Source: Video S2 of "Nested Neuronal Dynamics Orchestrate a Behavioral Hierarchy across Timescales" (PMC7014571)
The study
The authors track posture and image calcium in moving and immobilised young adult C. elegans, asking how neuronal activity relates to movements on different timescales: forward/reverse crawling, body bends and head bends.

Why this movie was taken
It is an example recording of SMD head motor neurons (SMDD dorsal-projecting, SMDV ventral-projecting) in a freely moving lite-1 animal on food-free agar under a coverglass. SMDs express GCaMP6f (calcium) and mCherry (reference). Upper left: SMD fluorescence, 63x, about 30 Hz, scale bar 10 µm; which channel is shown is not stated. Lower left: the same animal in infrared, 4x, dots marking the segments used for bend angles, head labelled, scale bar 100 µm. Upper right: ΔR/R0 (normalised GCaMP/mCherry ratio), SMDV red, SMDD blue, reversals grey. Lower right: bend-angle kymogram, head (top) to tail, -0.4 (blue) to 0.4 rad (red); which sign is dorsal is not stated. Black vertical line: current time; axis 0 to about 57 s.

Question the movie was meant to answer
How does SMDD and SMDV activity relate to bending and crawling direction?

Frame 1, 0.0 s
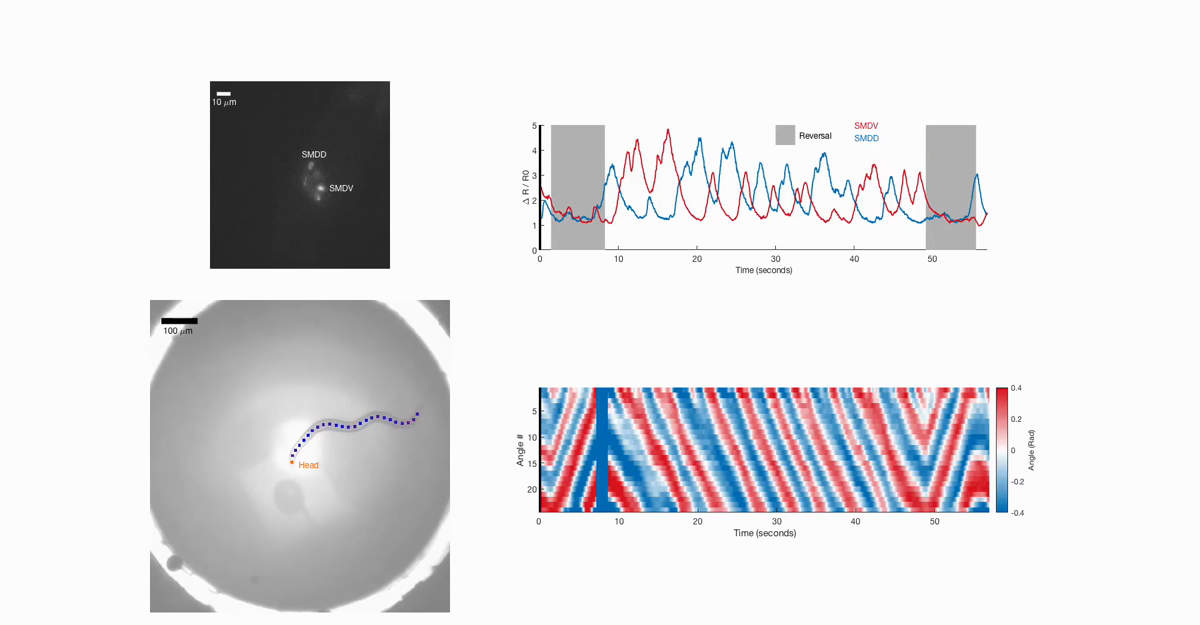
The SMDs are cholinergic motor neurons that drive head and neck muscle: SMDD projects to the dorsal side, SMDV to the ventral. In *C. elegans*, contraction on one side with relaxation on the other bends the head, and forward crawling sends such bends toward the tail, while reversals send them headward. In other work, SMDD calcium rises with dorsal and SMDV calcium with ventral head bends (PMC6010301). The recording asks whether their calcium follows bending, crawling direction, or both; dividing GCaMP6f by mCherry reduces motion artefacts, and the *lite-1* mutation blunts escape from the imaging light.

The animal is now just outside a marked reversal, which begins about 1.4 s later. Its body holds a shallow travelling-wave posture, although one frame cannot show movement. SMDV calcium is moderately raised, near 2.5, and falls as the reversal approaches, with SMDD lower. One soma of each class is labelled, on opposite sides of the head. Published anatomy puts SMDV somata dorsally and SMDD somata ventrally, opposite to the muscle each class serves (PMC6010301), so the SMDV soma probably marks this animal's dorsal side.

The plots already cover the whole minute. SMDD and SMDV largely alternate while the animal is not reversing, when bend bands slope tailward, and both stay low through most of each reversal even though bends still travel headward. This suggests that crawling direction gates SMD activity and that body waves can continue without strong SMD calcium. These are correlations, so they do not establish causation.

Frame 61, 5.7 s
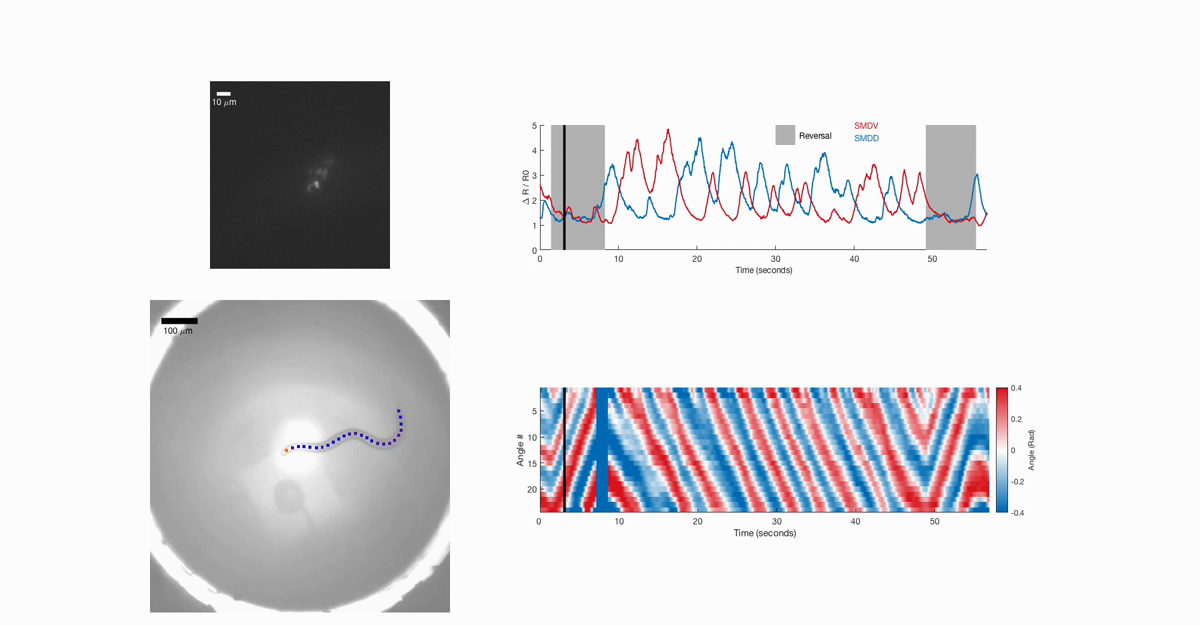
The animal has switched into reversal: by the plot's own clock only about 3.2 s have passed, and the reversal began near 1.5 s. A deep bend has formed in the tail half while the front has straightened, and the kymogram bands now run from tail to head, as expected when the tail leads backward crawling.

Just before the switch, SMDD rose briefly to about 2 while SMDV was still raised. Both then fell to about 1.3-1.5, with no strong alternation. The ratio is the better evidence here, because the dimmer, reoriented somata in the image could reflect head movement or focus.

The tail bend deepens while SMD calcium is low, so other motor neurons are probably driving it. In other work, AVA and related command interneurons engage the A-type motor neurons for reversal. That same state may suppress SMDs or remove their excitation, but neither circuit is imaged here. Because GCaMP decays slowly, SMD activity may have dropped earlier than the traces show.

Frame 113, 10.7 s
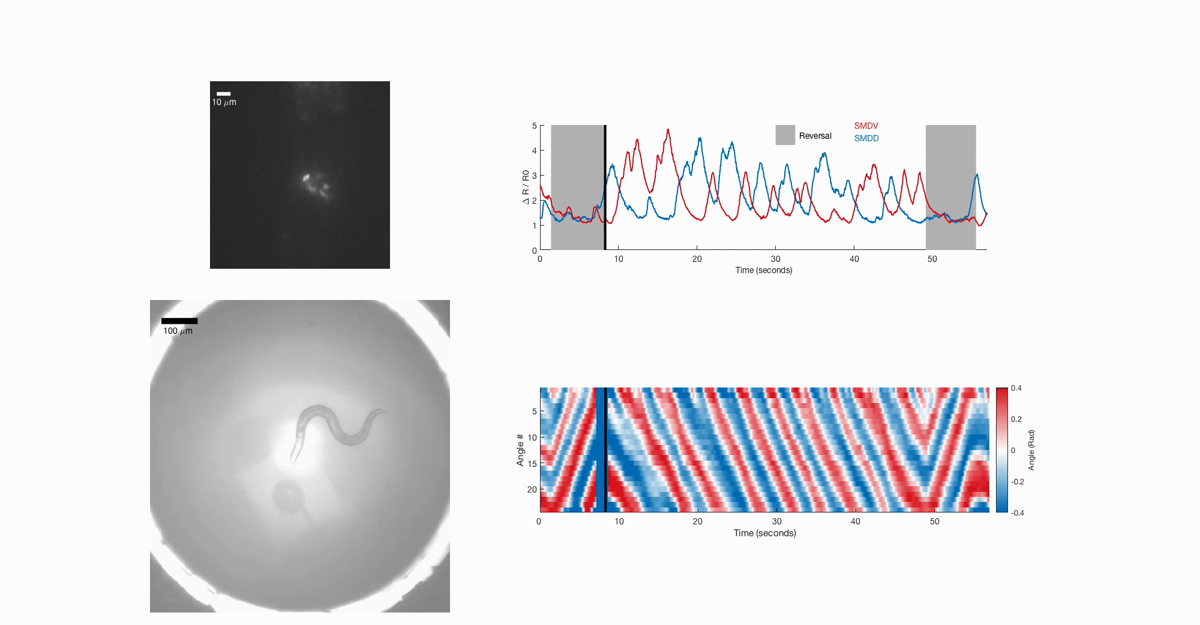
The animal finishes its reversal while SMD activity returns on one side. By the plot clock (about 3.1 to 8.3 s), the bends deepen and travel from tail toward head. Near 7 s the head tip is hooked to one side, and SMDV rises briefly to about 1.7 before falling back to about 1.1. The head then unhooks and sweeps the other way through roughly a quarter turn, ending nearly straight, while SMDD climbs to roughly 2.5 as the reversal ends.

SMDD therefore rises about a second before crawling direction is scored as changed, so my earlier "gating by direction" was too strict. The body bends behind the head are already slowing almost to a standstill over that second, however, so SMDD returns as the backward wave fades rather than during full reversal. In whole-brain recordings, SMDD or SMDV activates with dorsal or ventral turns, respectively. The head sweeps toward the side of the SMDV soma, the probable dorsal side, so SMDD is probably helping a dorsal head bend here, perhaps while opposing SMDV.

The uniform -0.4 block near 7.2-8.7 s is probably failed tracking, since the segment dots vanish and the body visibly has bends in both directions.

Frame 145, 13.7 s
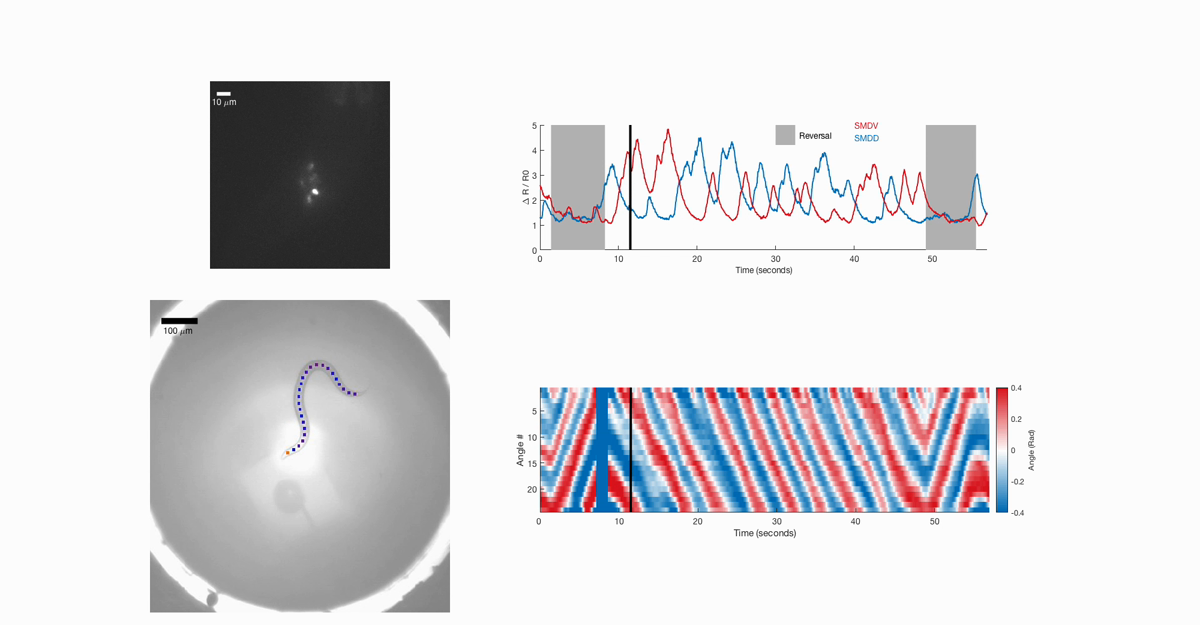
The animal resumes forward crawling with a turn, and SMD activity passes from the dorsal to the ventral class as the head swings from one side to the other. On the plot clock (8.3 to 11.5 s), SMDD peaks near 3.4 at about 9 s, with the head tip hooked toward the side of the SMDV soma, the probable dorsal side. SMDV then climbs from about 1.1 to nearly 4 while SMDD falls below 2. The traces cross near 10 s, as the head straightens before hooking the other way. The body axis rotates by roughly 45° toward the SMDD-associated side, so the turn that ends the reversal reorients the animal.

The SMDD soma is brightest at the SMDD peak and the SMDV soma takes over as its ratio rises, which fits a real handover. General arousal on leaving reversal should have raised both classes together, so opposing inputs or mutual inhibition are more likely. Proprioceptive feedback from the bending neck could also contribute: TRPC channels in SMDD carry stretch responses, and head muscle contraction alone can raise SMD calcium (PMC6010301).

Body bends again spread tailward. The segment dots have returned, supporting failed tracking for most of the earlier uniform block.

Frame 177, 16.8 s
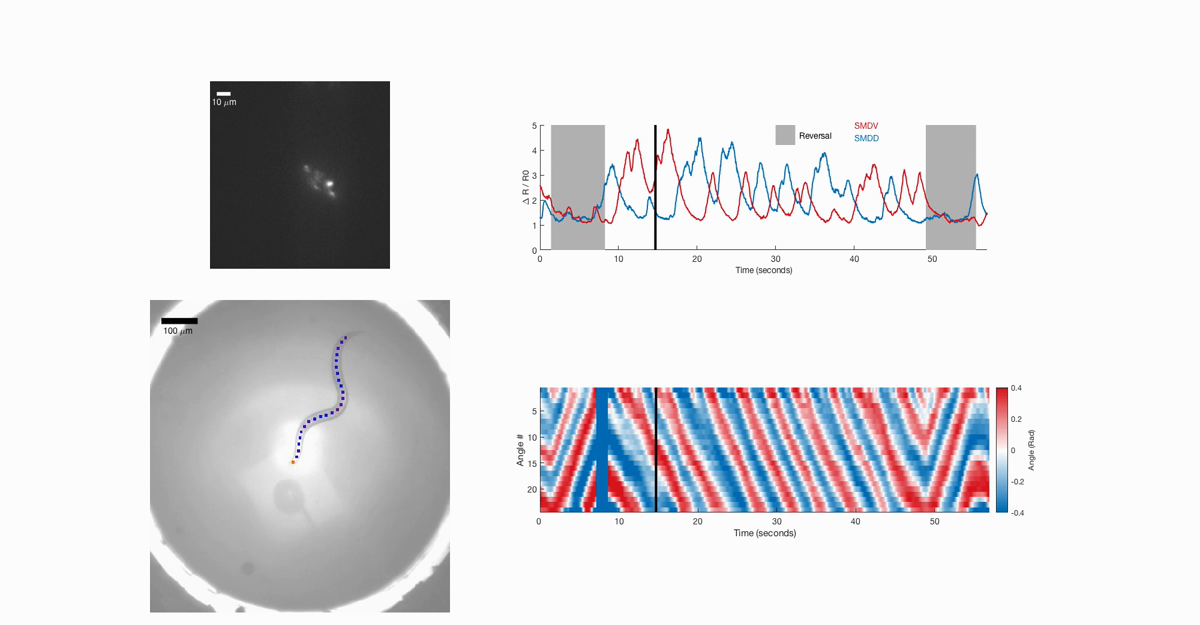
The animal keeps crawling forward while the SMD pair runs a lopsided alternation. On the plot clock (11.5 to 14.8 s), SMDV dips briefly to about 3.2 near 11.6 s, peaks near 4.4 at about 12.4 s, falls only to about 2.3, then climbs again past 3. As it falls, SMDD rises briefly to about 2.1 near 14 s and drops back to about 1.4. The head tip briefly straightens around SMDV's first dip while the neck stays bent to the SMDV side, then the head swings fully across as SMDD pulses. Body bends keep moving tailward.

Antiphase timing therefore holds, but the two classes are not equally strong, even though the tip bends about as far to each side. Head bending seems to carry two rhythms: full swings with a dorsal-ventral exchange, and a quick flick of the tip, a head cast, which here comes with a notch in the active class and no response in its partner. Both ride on a slower ventral bias, perhaps a residue of the turn or a steering signal. Slow GCaMP decay could keep the SMDV trough high, but it would not explain the weak SMDD pulse. Residual SMDV activity may be restraining SMDD, directly or through shared inputs, though this recording cannot test that.

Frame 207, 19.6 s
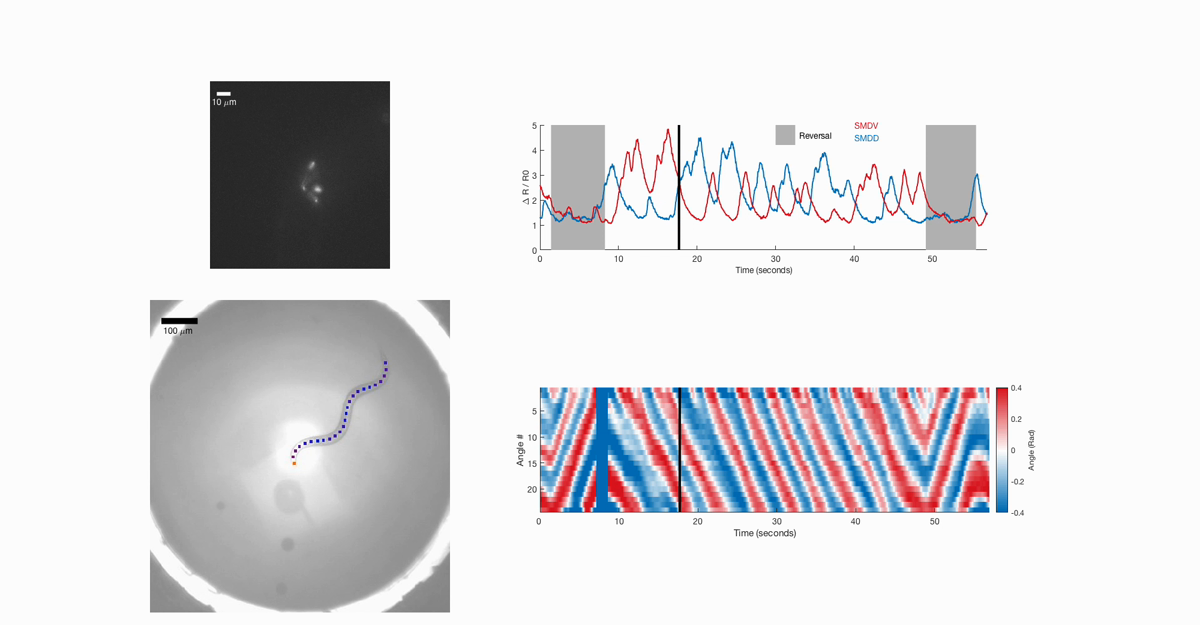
The animal keeps crawling forward while SMD activity passes from the ventral to the dorsal class. On the plot clock (14.8 to 17.7 s), SMDV climbs to about 4.8 near 16.3 s, with one brief hesitation near 15.3 s, as the head bends to its side, while SMDD stays flat near 1.3. SMDV then falls, and from about 17 s SMDD rises steeply; they meet near 2.7 as the head hooks the other way. The SMDV soma, brightest at its peak, dims while the SMDD soma brightens, supporting a real exchange.

SMDD starts rising about half a second after SMDV starts falling, which fits release from inhibition. The head tip, however, crosses to the SMDD side near 16.7 s, just before SMDD's steep rise, so a shared head-bending rhythm or neck feedback could produce the same order.

During this SMDV-dominated stretch the body axis rotates about 15° toward the SMDV-associated side, which fits the idea that the ventral bias helps steer. Body bends keep travelling tailward without a matching break, so this switch probably adjusts head bending or steering rather than crawling direction.

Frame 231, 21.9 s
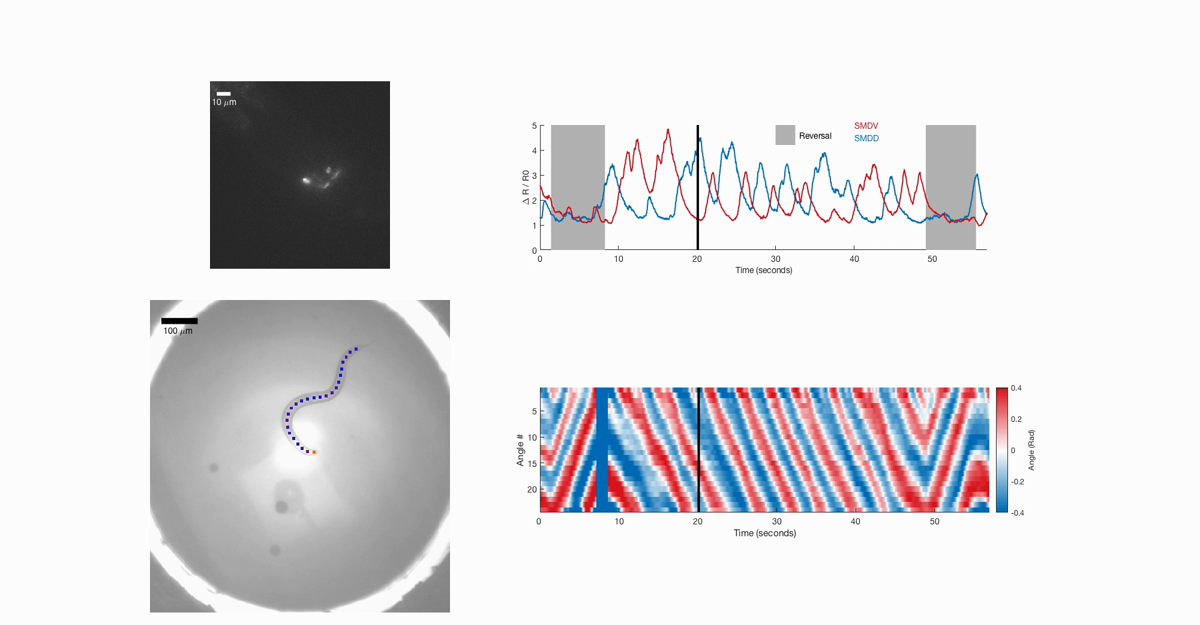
The SMDD neurons now dominate while the animal makes a sustained neck bend without leaving forward crawling. On the plot clock (17.7 to 20.1 s), SMDD climbs from about 2.7 to 3.5, dips to about 3 near 19.2 s, then rises again past 4. SMDV declines smoothly to about 1.2. The neck stays bent to the SMDD-associated side, turning the front of the body into a broad curve, but the head tip does not: it hooks to that side, flicks out past straight near 19.3 s, and hooks back. Older bends continue tailward.

The tip's flick is a head cast confined to the nose, and SMDD's dip accompanies it, so the fine structure of SMD calcium probably follows these quick head movements. The dip brings no SMDV pulse, so the tip can swing out without the opposing class being recruited; a brief drop in SMDD drive, or other head motor neurons such as RMD, may suffice.

The broad curve is close to a mirror image of the earlier ventral bias and strengthens the idea of a slow steering signal that can favour either class. SMDV's smooth fall probably includes slow GCaMP decay. The head bends toward the side of the SMDV soma, which lies dorsally in published anatomy, so negative angles are probably dorsal, as expected for SMDD.

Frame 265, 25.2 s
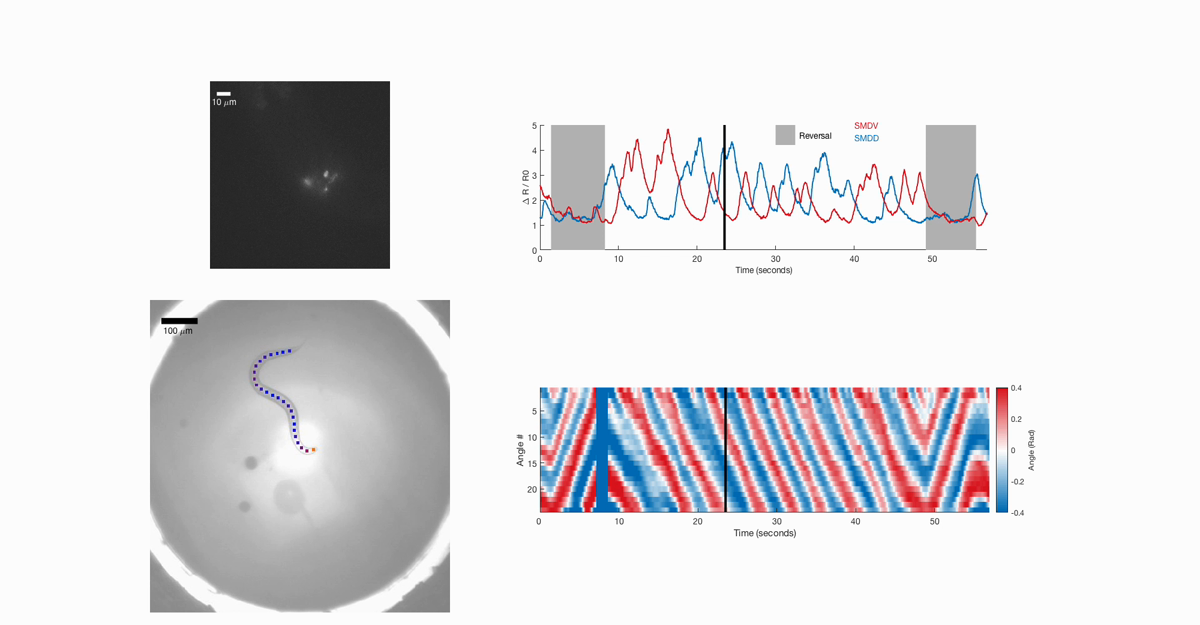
The SMD pair completes one full dorsal-ventral-dorsal exchange as the animal turns strongly within a stretch of forward crawling. On the plot clock (20.1 to 23.5 s), SMDD peaks near 4.5 and falls to about 1.9, while SMDV leaves its floor just after the SMDD peak, reaches about 3.1 near 22 s and drops to about 1.5. SMDD then rebounds to about 4. The head swings fully across to the SMDV-associated side and back, with the tip crossing about 0.8 s before the traces first cross and 0.3 s before they cross back. The SMDV soma is brightest during its pulse.

One cycle of SMD calcium thus accompanies one head swing, while body bends keep travelling tailward. The tip's lead suggests that other head motor neurons, or release of one side, begin the swing, though GCaMP also delays the calcium signal. Reciprocal inhibition, shared opposing drive or neck feedback could time each switch.

The body axis rotates about 60° toward the SMDD-associated side in these 3.4 s, as the earlier deep curve passes back along the body. SMDV's smaller, shorter peak shows that the dorsal bias persists. In other work, ablating SMDD makes animals circle ventrally and ablating SMDV makes them circle dorsally (PMC6010301), so this bias could plausibly help steer the turn.

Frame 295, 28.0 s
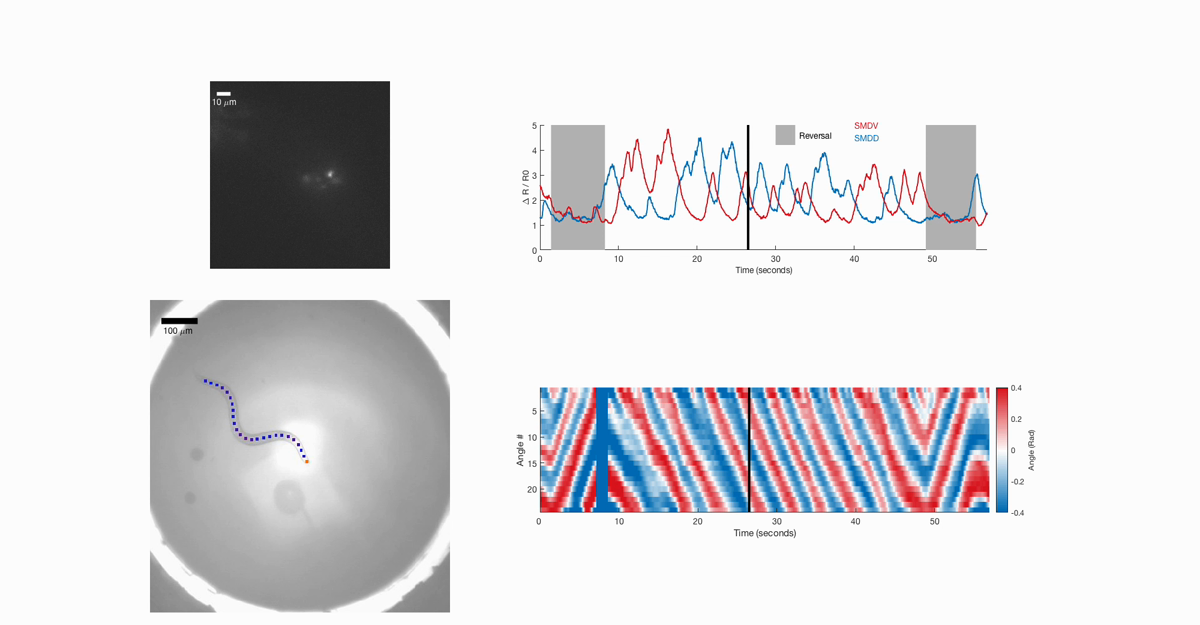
The SMD pair makes another full handover, from dorsal to ventral, as the animal crawls forward and its head swings across. On the plot clock (23.5 to 26.6 s), SMDD holds high and peaks near 4.3 at about 24.4 s, with the head hooked to its side. SMDD then drops, SMDV leaves its floor of about 1.2 roughly half a second later, and they cross near 25.7 s. The head tip has already crossed by 24.8 s, while SMDV is barely off its floor; the bend reaches the neck as the traces cross. SMDV peaks near 3.1, and its soma becomes brightest.

Successive peaks within each class are now about 4 s apart, so the rhythm has become regular, and SMDV still peaks lower, so the dorsal bias persists. SMD calcium keeps time with the neck bend more closely than with the tip. That suits SMDs driving neck muscle or sensing its contraction, while something else may start the tip moving; GCaMP's delay could account for part of the lag. The repeated fall-then-rise order suits release from inhibition, but a head oscillator driving both classes would give the same order.

The body axis turns a further 30° or so toward the SMDD-associated side. Body bends keep travelling tailward without interruption.

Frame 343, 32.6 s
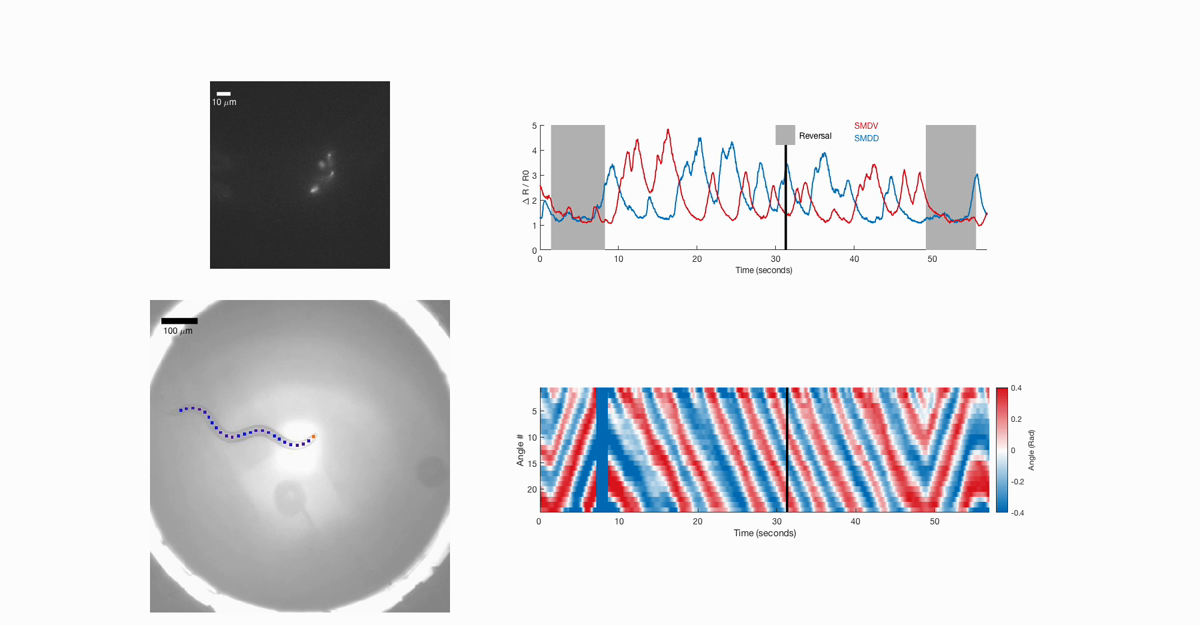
The SMD pair repeats its alternation with smaller calcium peaks and slightly quicker cycles as the animal crawls forward. On the plot clock (26.6 to 31.4 s), SMDD peaks near 3.5 at about 28 s, SMDV near 2.6 at about 29.7 s, and SMDD again near 3.4 at about 31.4 s. The head turns to one side around each SMDD peak and to the other around the SMDV peak, and the SMDD soma brightens with both SMDD peaks. Same-class peaks are now about 3.5 s apart instead of 4 s, and bends still move tailward.

The head tip and mid-body bend about as far as in the previous cycle, and the neck only slightly less. The weaker calcium therefore does not mean that movement fell in proportion. Shorter bursts of SMD activity would shrink GCaMP peaks because the sensor decays slowly, and other head motor neurons could maintain the swing.

SMDD still dominates, and the body axis has rotated by roughly another 25° toward the SMDD-associated side. This continues to support the steering idea, although a shared upstream signal could set both SMD bias and turning.

